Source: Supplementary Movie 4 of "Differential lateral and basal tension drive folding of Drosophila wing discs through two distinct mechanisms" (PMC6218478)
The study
The authors culture wing imaginal discs from Drosophila larvae, film them as folds form, cut cell edges with a laser to compare mechanical tension, and build a 3D vertex model of the tissue.

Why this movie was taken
It compares single-edge cuts at two levels of the epithelium, in the pouch region outside the folds, in discs from larvae 72 h after egg lay. Indy-GFP (grey) outlines cell membranes. Left panel: apical side, cut at the level of adherens junctions; right panel: basal side. For each, the side being cut faced the objective. One cell edge per panel is cut with a pulsed 355 nm ultraviolet laser at around 14 s on the clock. Red dots mark the two vertices at the ends of the cut edge. The printed clock runs from 00:00 to 01:05, read here as minutes:seconds; 131 frames, so about 0.5 s apart (the methods give 0.25 s for the recordings). Scale bars 10 µm.

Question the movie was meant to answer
How do the vertices of a cut edge and the surrounding cells move after ablation, and how do the apical and basal sides compare?

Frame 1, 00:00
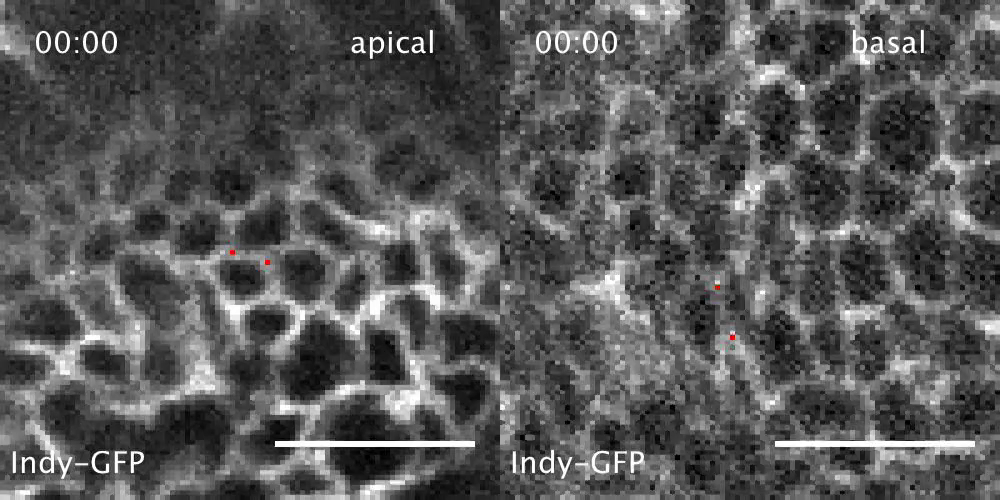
The wing disc pouch is a pseudostratified epithelium of tall, thin cells, each spanning the sheet from an apical surface facing the disc lumen to a basal surface resting on extracellular matrix. From other work, E-cadherin junctions near the apical end couple neighbouring cells and anchor contractile actomyosin, while basal F-actin and myosin work with integrins and the matrix. An edge under tension is held in place by opposing forces from its neighbours and by the cell contents. Cutting it removes its contribution, so its end vertices should spring apart; initial recoil speed reports tension relative to local drag, which may differ between the two sides.

At this moment, about 14 s before the cut, both networks are intact. Indy-GFP outlines closely packed apical cells of varied size, sharpest in one part of the field and fading elsewhere, probably because the curved sheet leaves the focal plane. Basal outlines are grainier and less continuous, especially around the chosen edge, so vertex positions are less certain there. The marked vertices sit roughly 1.8 µm apart apically and 2.6 µm basally, the starting lengths for comparison. A still frame cannot reveal tension: an edge can look the same whether strongly or weakly loaded.

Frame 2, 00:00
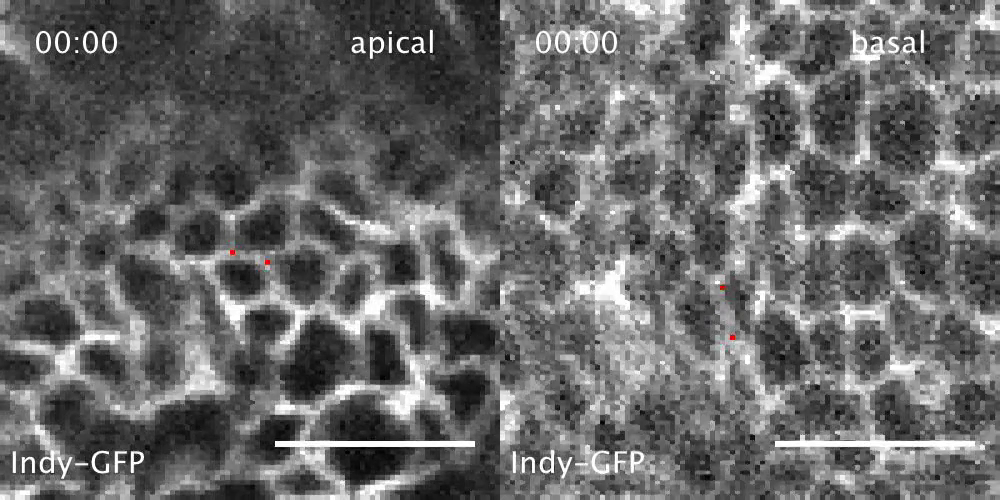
Neither side of the epithelium has rearranged in this half-second or so before the cut, so the network looks mechanically balanced on this timescale. The apical cells keep their shapes and neighbours, and the two vertices of the target edge stay about 1.8 µm apart. Basally, one marked vertex shifts sideways by about 0.25 µm, a single image pixel, while the spacing stays close to 2.6 µm. Given the grainy outlines there, that is within tracking uncertainty and gives a rough noise floor for judging later recoil.

Indy-GFP looks brighter across the basal cells, both membranes and interiors. Such a broad rise is too fast for new protein and probably reflects detection or focus, so it says nothing about basal membrane content or tension. Resting stability also does not mean low tension, since strongly loaded edges stay still while neighbouring forces balance them.

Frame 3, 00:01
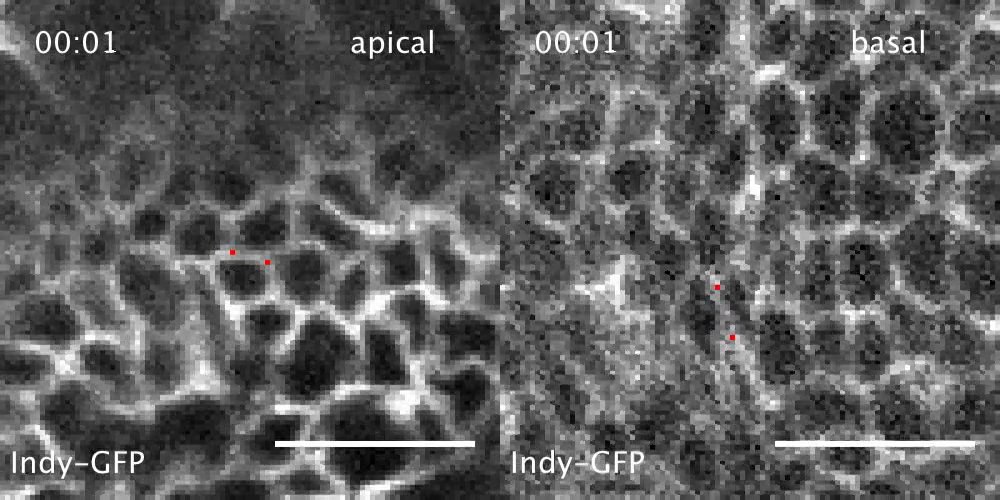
The epithelium is still at rest on both sides, about 13 s before the cut. The apical cells keep their outlines and neighbours, and the target edge stays about 1.8 µm long. Basally, the vertex that had shifted sideways by about 0.25 µm returns to where it began, so the edge regains its original direction and its length of about 2.6 µm. Neighbouring basal cells do not move with it in any coordinated way, so the excursion was most likely uncertainty in placing the vertex, although a small membrane fluctuation cannot be excluded.

The brighter Indy-GFP signal seen basally a moment ago has already faded, and cell interiors stand out darker against their membranes. Such quick reversal supports the earlier reading that detection or focus varied, rather than membrane content. Cells left of the target edge remain poorly outlined, so basal recoil will be easier to judge from the cells on its other side.

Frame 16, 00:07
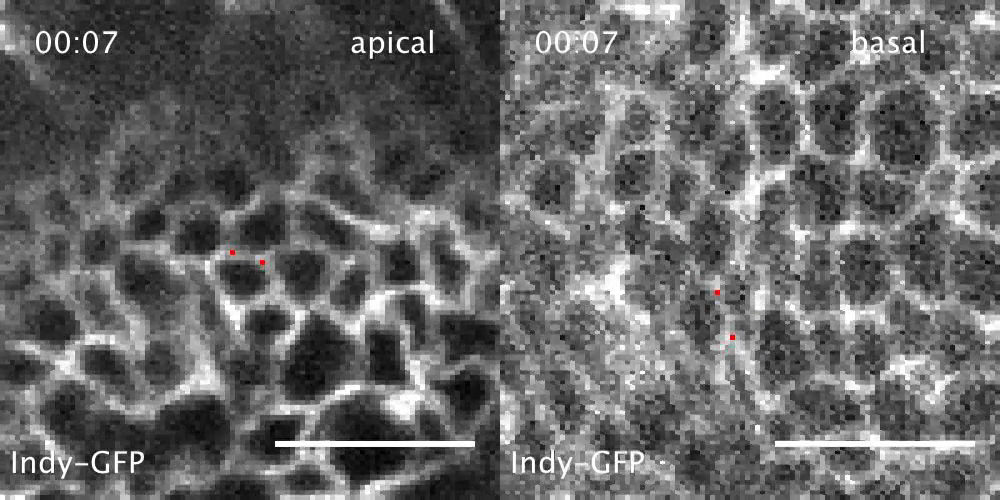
Both sides of the epithelium remain close to mechanical balance over these six seconds, with the cut still about 7 s away. Apical cells keep their neighbours and nearly unchanged outlines, and no basal cell change outlasts the flicker in Indy-GFP brightness, so there is no sign of flow or coordinated contraction.

The marked edges do end slightly shorter, about 1.6 µm apically and 2.4 µm basally. In each, one vertex steps inward by a single pixel at around 5 s and stays there. Actomyosin in other epithelia makes junctions fluctuate by such amounts, so a small real shortening is possible. However, a step of one pixel, unaccompanied by any clear change in adjoining cells, could equally come from rounding in vertex placement. The two sides stepping at a similar time is no evidence of coupling, since they are separate cuts. Recoil is best measured from the lengths just before ablation, and must clearly exceed this drift.

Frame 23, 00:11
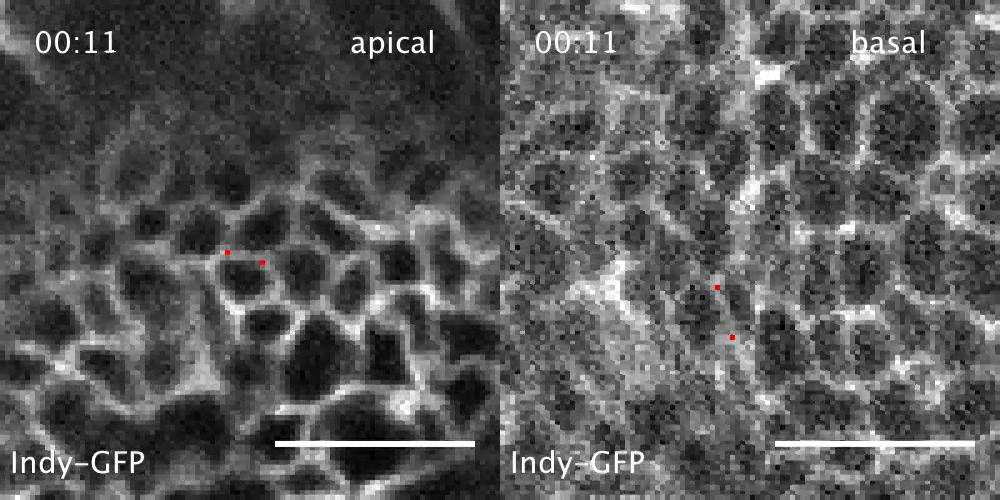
The epithelium is still mechanically balanced on both sides, about 3 s before the cut, and both edges are back at their starting lengths. The basal edge returns to about 2.6 µm at around 8 to 9 s, as the vertex that had moved inward moves back. The apical edge returns to about 1.8 µm at around 10 to 11 s, but through an outward step of its other vertex, so the marked pair has shifted slightly along the edge. Cells bordering the edges keep their neighbours and show no matching shape change, so these steps are not early recoil.

The recovery weakens the idea of sustained shortening: each edge has wavered by about 0.25 µm around a steady length. Vertex-placement error would do this, although small fluctuations in junctional or cortical actomyosin pull remain possible. The original lengths are again the baseline, and tension-driven recoil should appear as larger, directed separation that does not reverse within seconds, with neighbouring cells moving too.

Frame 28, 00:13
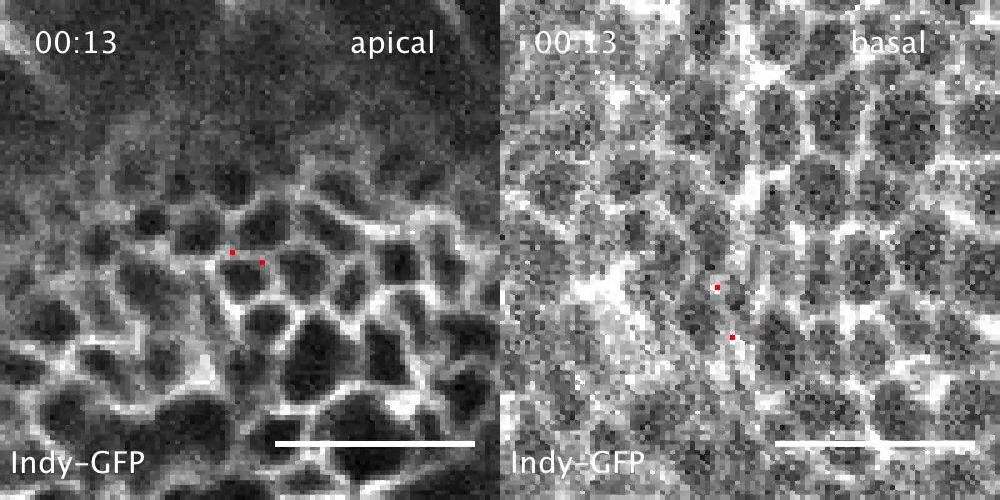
Both sides of the epithelium are still intact and mechanically balanced, within about a second of the cut. Apical cells keep their neighbours and outlines. The target apical edge is back at about 1.6 µm because one vertex stepped inward by a single pixel at around 12 s, the same small waver as before. A brief pull by junctional actomyosin could do this, but so could vertex-placement error, and bordering cells show no matching change. The pre-cut apical length is therefore best taken as 1.6 to 1.8 µm, while the basal edge holds at 2.6 µm.

Indy-GFP brightens abruptly across the whole basal field at about 13 s, in cell interiors as well as membranes. A similar flicker occurred at the start, and neither the basal vertices nor their neighbours move with it, so it probably reflects detection or focus and is not evidence that the edge has been cut. Neither edge yet shows the outward separation expected if tension were released.

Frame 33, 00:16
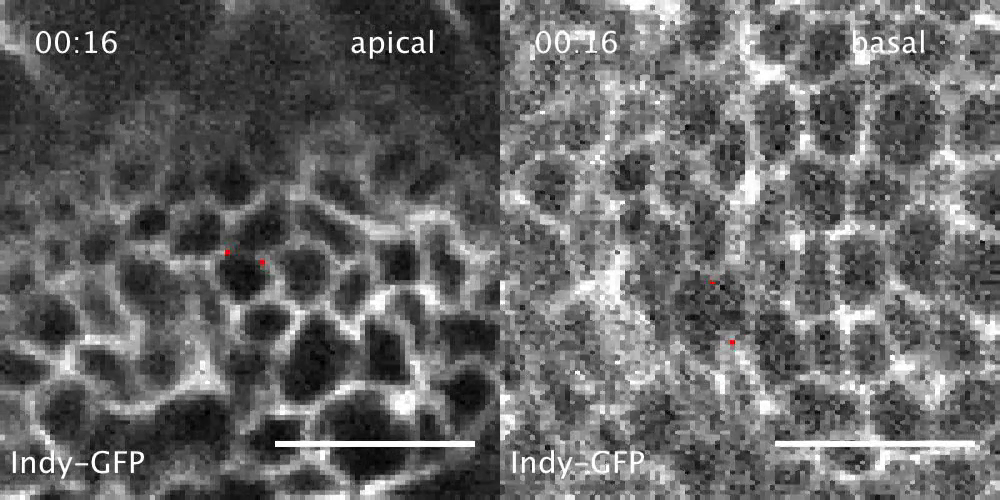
Both edges have now been cut, and the basal side recoils at once. Between the 14 s and 15 s readings, Indy-GFP is lost between the basal vertices and the two flanking cells look like one dark area. Within the same half-second step both vertices move outward, lengthening the gap from about 2.6 to 3.2 µm, where it stays until 16 s. Neighbouring cells move with them: those beyond one vertex shift away by about 0.3 µm, over a distance of some 8 µm, while beyond the other vertex the nearest cells shift about 0.2 µm. Cells beside the edge on the better-outlined side draw in by about 0.15 µm. Stretching along the cut line with slight narrowing across it is what released tension should produce, and bleaching alone could not do it.

The apical edge also fades and the cell beside it darkens, yet only one vertex steps outward, from about 1.6 to 1.8 µm, within the pre-cut range. Apical neighbours stay within about 0.1 µm, so there is no collective apical recoil.

The basal movement could reflect higher tension or lower drag; one cut per side cannot separate these.

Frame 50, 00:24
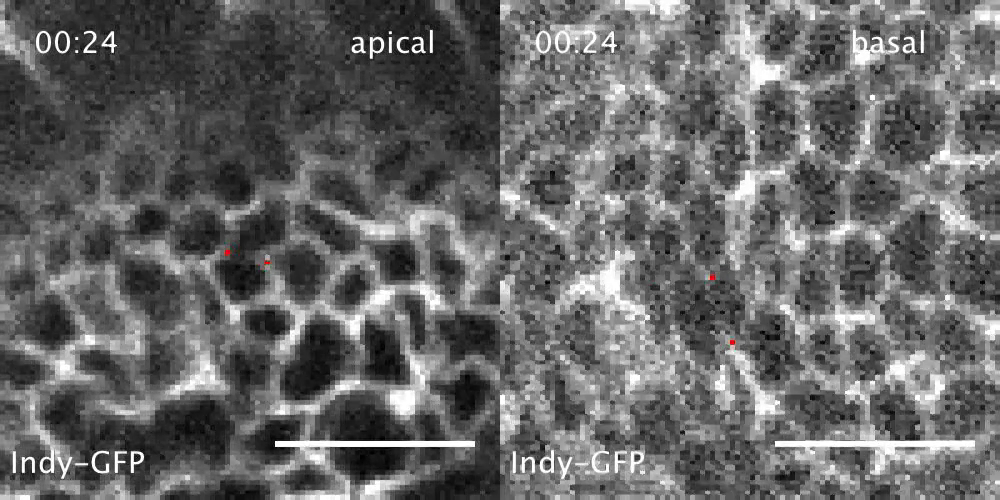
The basal cells are settling into a new force balance after the cut. One vertex moves slightly further outward by 17 s, widening the gap from about 3.2 to 3.4 µm, and it then holds to 24 s. The cells beyond that vertex keep creeping away, from about 0.3 to 0.5 µm in total, at a slowing pace. A fast jump followed by slow creep suggests stored tension was released quickly, then resisted by viscous drag and by neighbouring cells and probably matrix.

The apical edge shows no comparable response. Its other vertex, which had not moved at the cut, steps outward by about 0.25 µm at around 23 s, returns for a moment and steps out again by 24 s, giving about 2.1 µm. Neighbouring apical cells do not move with it, so vertex-placement error or a small junctional fluctuation is more likely than slow recoil. The gap is then about 0.3 to 0.5 µm above its pre-cut range of lengths apically, against a steady 0.8 µm basally.

Indy-GFP has not returned as a clear membrane across either gap, so there is no visible resealing. Surrounding cells keep their neighbours, with no sign of wound contraction.

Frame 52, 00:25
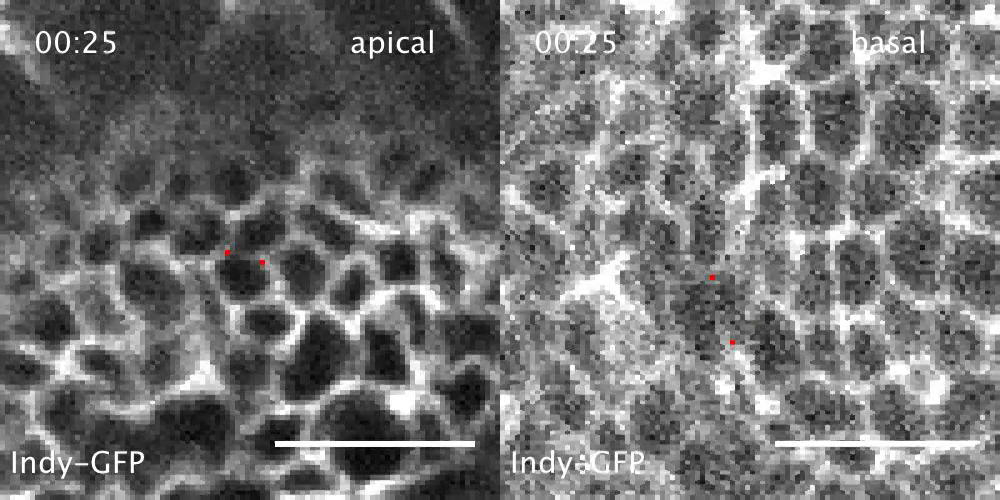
The basal cut edge has stopped recoiling: its vertices stay about 3.4 µm apart and the area between them remains dark, even as Indy-GFP brightens across the rest of the basal field. The surrounding cells and their attachments therefore seem to hold the new force balance, with no sign yet of elastic return or active closure.

On the apical side, the vertex that had stepped outward steps back by one pixel, returning the gap from about 2.1 to 1.8 µm, within its pre-cut range. This weakens the earlier suggestion of slow apical recoil; the step was probably vertex-placement error or a small junctional fluctuation. The two flanking apical cells now look more clearly separated by a faint Indy-GFP band. Membrane signal may be recovering there, but outlines sharpen across the apical field at the same time, so a focus or detection change could equally reveal it. Neighbouring cells keep their arrangement on both sides.

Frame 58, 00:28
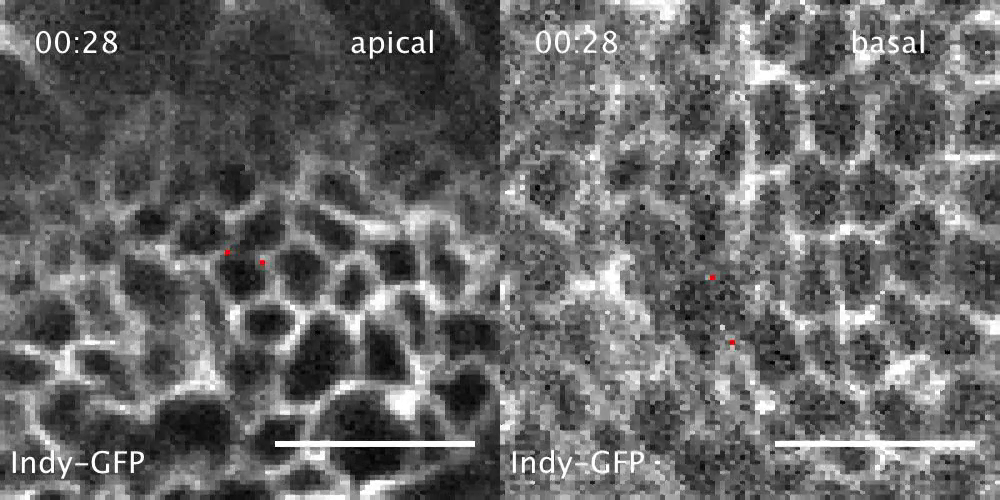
Both cut regions are in a near-steady force balance about 14 s after ablation, with no further recoil, elastic return or closure over these three seconds. Both basal vertices hold still, about 3.4 µm apart, and the tissue between them stays dark while Indy-GFP flickers across the whole basal field. This sustained separation fits tension that was released early, with the remaining pull now borne by neighbouring cells and probably their matrix attachments.

Apically, one vertex steps outward by a single pixel at around 27 s and is back within half a second, leaving the gap near 1.8 µm. This reversal further supports reading such steps as placement error or small fluctuation. The faint Indy-GFP band between the flanking apical cells persists, so it is not just a momentary flicker, but it could be membrane that was only bleached, recovering signal, or a lasting focus change. Neighbouring cells keep their contacts on both sides.

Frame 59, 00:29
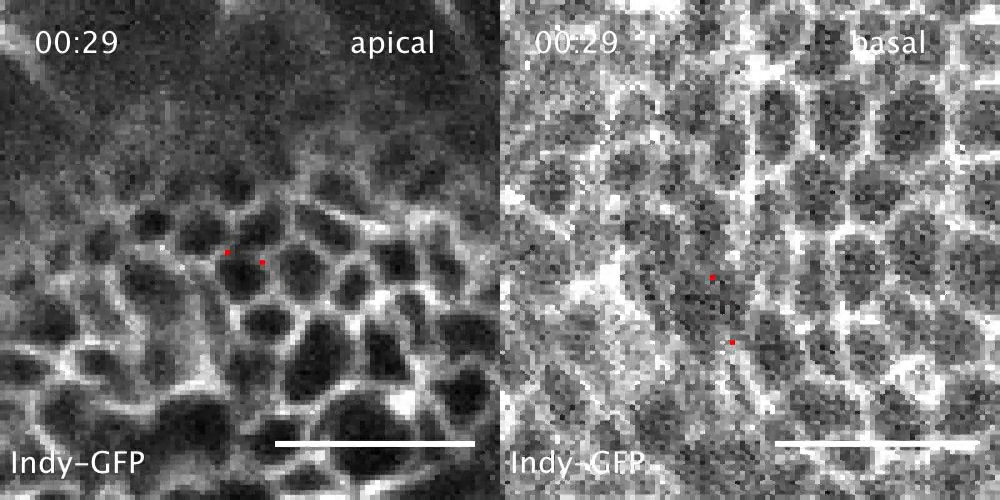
Neither side of the epithelium visibly rearranges over this interval, about 15 s after the cut. The basal vertices remain about 3.4 µm apart and the apical ones about 1.8 µm, and the surrounding cells keep their contacts. The basal gap therefore still shows neither elastic return nor active closure, as expected if neighbouring cells and their attachments have taken up the load.

Indy-GFP brightens across the whole basal field again, in interiors as well as membranes, so this is the same detection or focus flicker as before. The outline leading away from one vertex, between neighbouring cells, shows up more clearly, yet no membrane stands out between the two vertices. Taking the last few seconds together, there is a faint Indy-GFP band along the line of the cut, only slightly above the cells beside it and far weaker than the edge before the cut. It could be bleached or out-of-focus membrane, or membrane beginning to return, so loss of signal here does not by itself prove that the whole edge is gone. On the apical side the faint band between the flanking cells persists, without settling whether that edge was fully severed.

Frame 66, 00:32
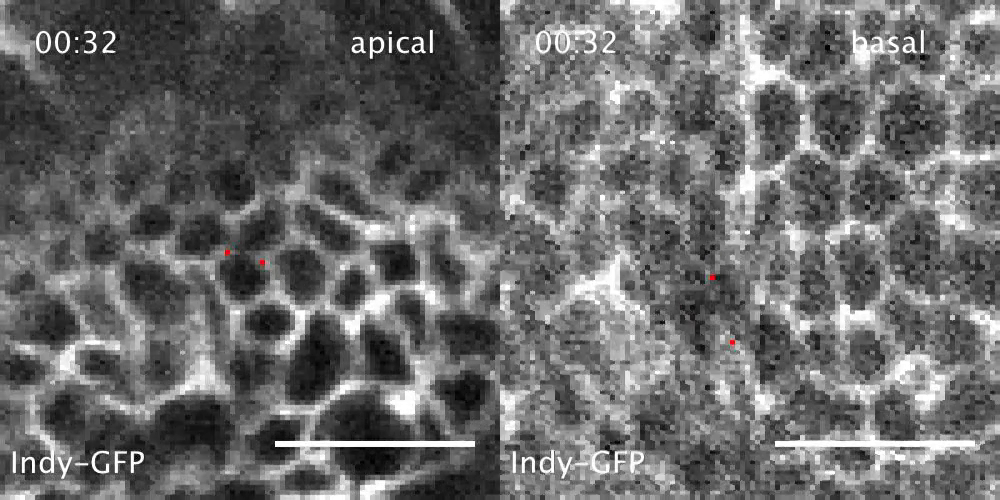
Both sides of the epithelium stay close to the same force balance, now about 18 s after the cut. The basal vertices remain about 3.4 µm apart. The apical edge is about 1.8 µm long, apart from about a second near 30 s when one vertex steps roughly 0.25 µm, mostly across the edge, and returns; a reversal so quick is probably vertex-placement error.

The region between the basal vertices stays dark, with no more than a faint Indy-GFP band along the line of the cut. Cells beyond one basal vertex creep about 0.1 µm further from it, while those beyond the other move slightly back toward it. Both ends are thus moving the same way, which looks more like slow drift of this part of the tissue than renewed opening or closure. In other epithelia, actomyosin-driven repair usually builds over tens of seconds to minutes, so a quiet interval this early does not rule out later closure.

Apically, the faint band between the flanking cells persists, so a partial cut or mere bleaching remains possible, and the small apical response cannot yet be taken as proof of low tension.

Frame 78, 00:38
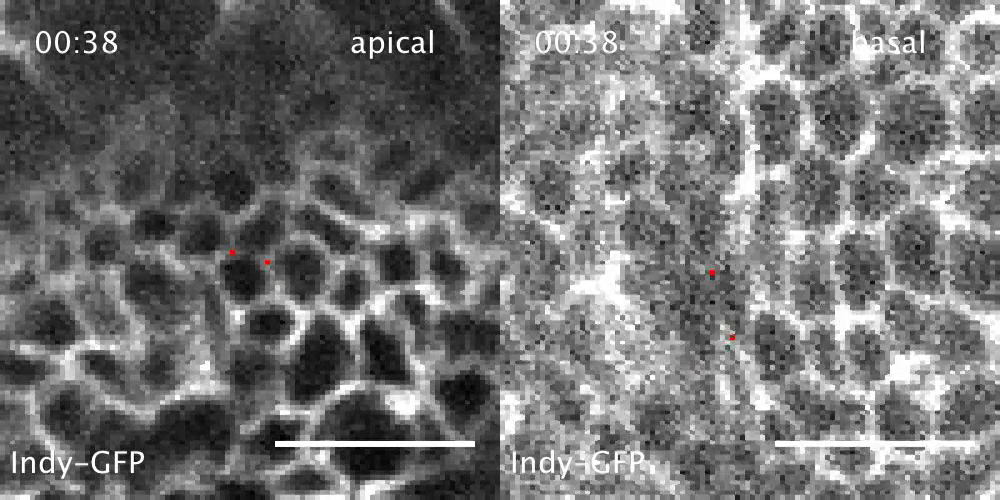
Both sides of the epithelium begin to shift slowly about 18 to 24 s after ablation. On the basal side, one vertex steps outward by about 0.25 µm at about 34 s, widening the gap from 3.4 to 3.6 µm for a few seconds; by 38 s its partner has stepped the same way, restoring 3.4 µm. Cells beyond the second vertex move in that direction by about 0.1 µm over the same seconds, and so do more distant cells, so the pair is probably carried by drift of the tissue, without renewed recoil or closure.

On the apical side, cells around the cut start to move toward it by roughly 0.1 µm, from both ends of the edge, and outlines beside it soften a little. The marked pair shifts along the edge with little net change: the length falls to about 1.6 µm at 33 s as one vertex steps inward and is back at 1.8 µm by 36 s as the other follows in the same direction. Early contraction around the damaged cells could draw neighbours in, but a change of focal level across a curved sheet would also move outlines.

No membrane is clearly restored across the basal gap, so visible resealing has not begun.

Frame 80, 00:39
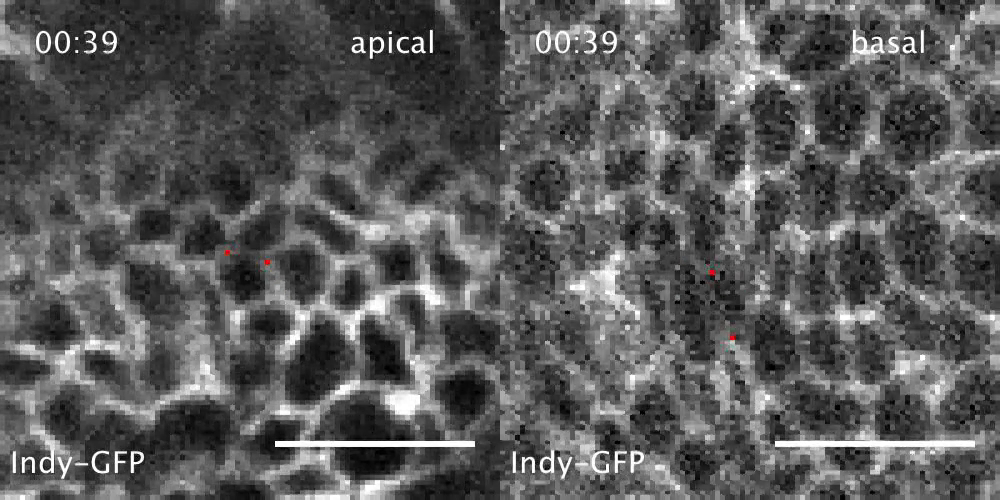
The basal side still holds its post-cut force balance about 25 s after ablation: the vertices stay about 3.4 µm apart, with neither renewed recoil nor closure. As the broad Indy-GFP brightening fades, surrounding basal cells are easier to tell from their membranes, including some on the previously poorly outlined side. They keep their contacts and do not crowd into the gap, and no continuous membrane links the vertices even in this clearer view. Early repair out of view remains possible.

On the apical side, one vertex steps outward by a single pixel within the last half-second, taking the gap from about 1.8 to 2.1 µm. The flanking cells show no matching stretch, and the same small opening reversed at 25 s, so this is probably placement error or a brief junctional fluctuation. Only if it persists would slow apical relaxation become more likely.

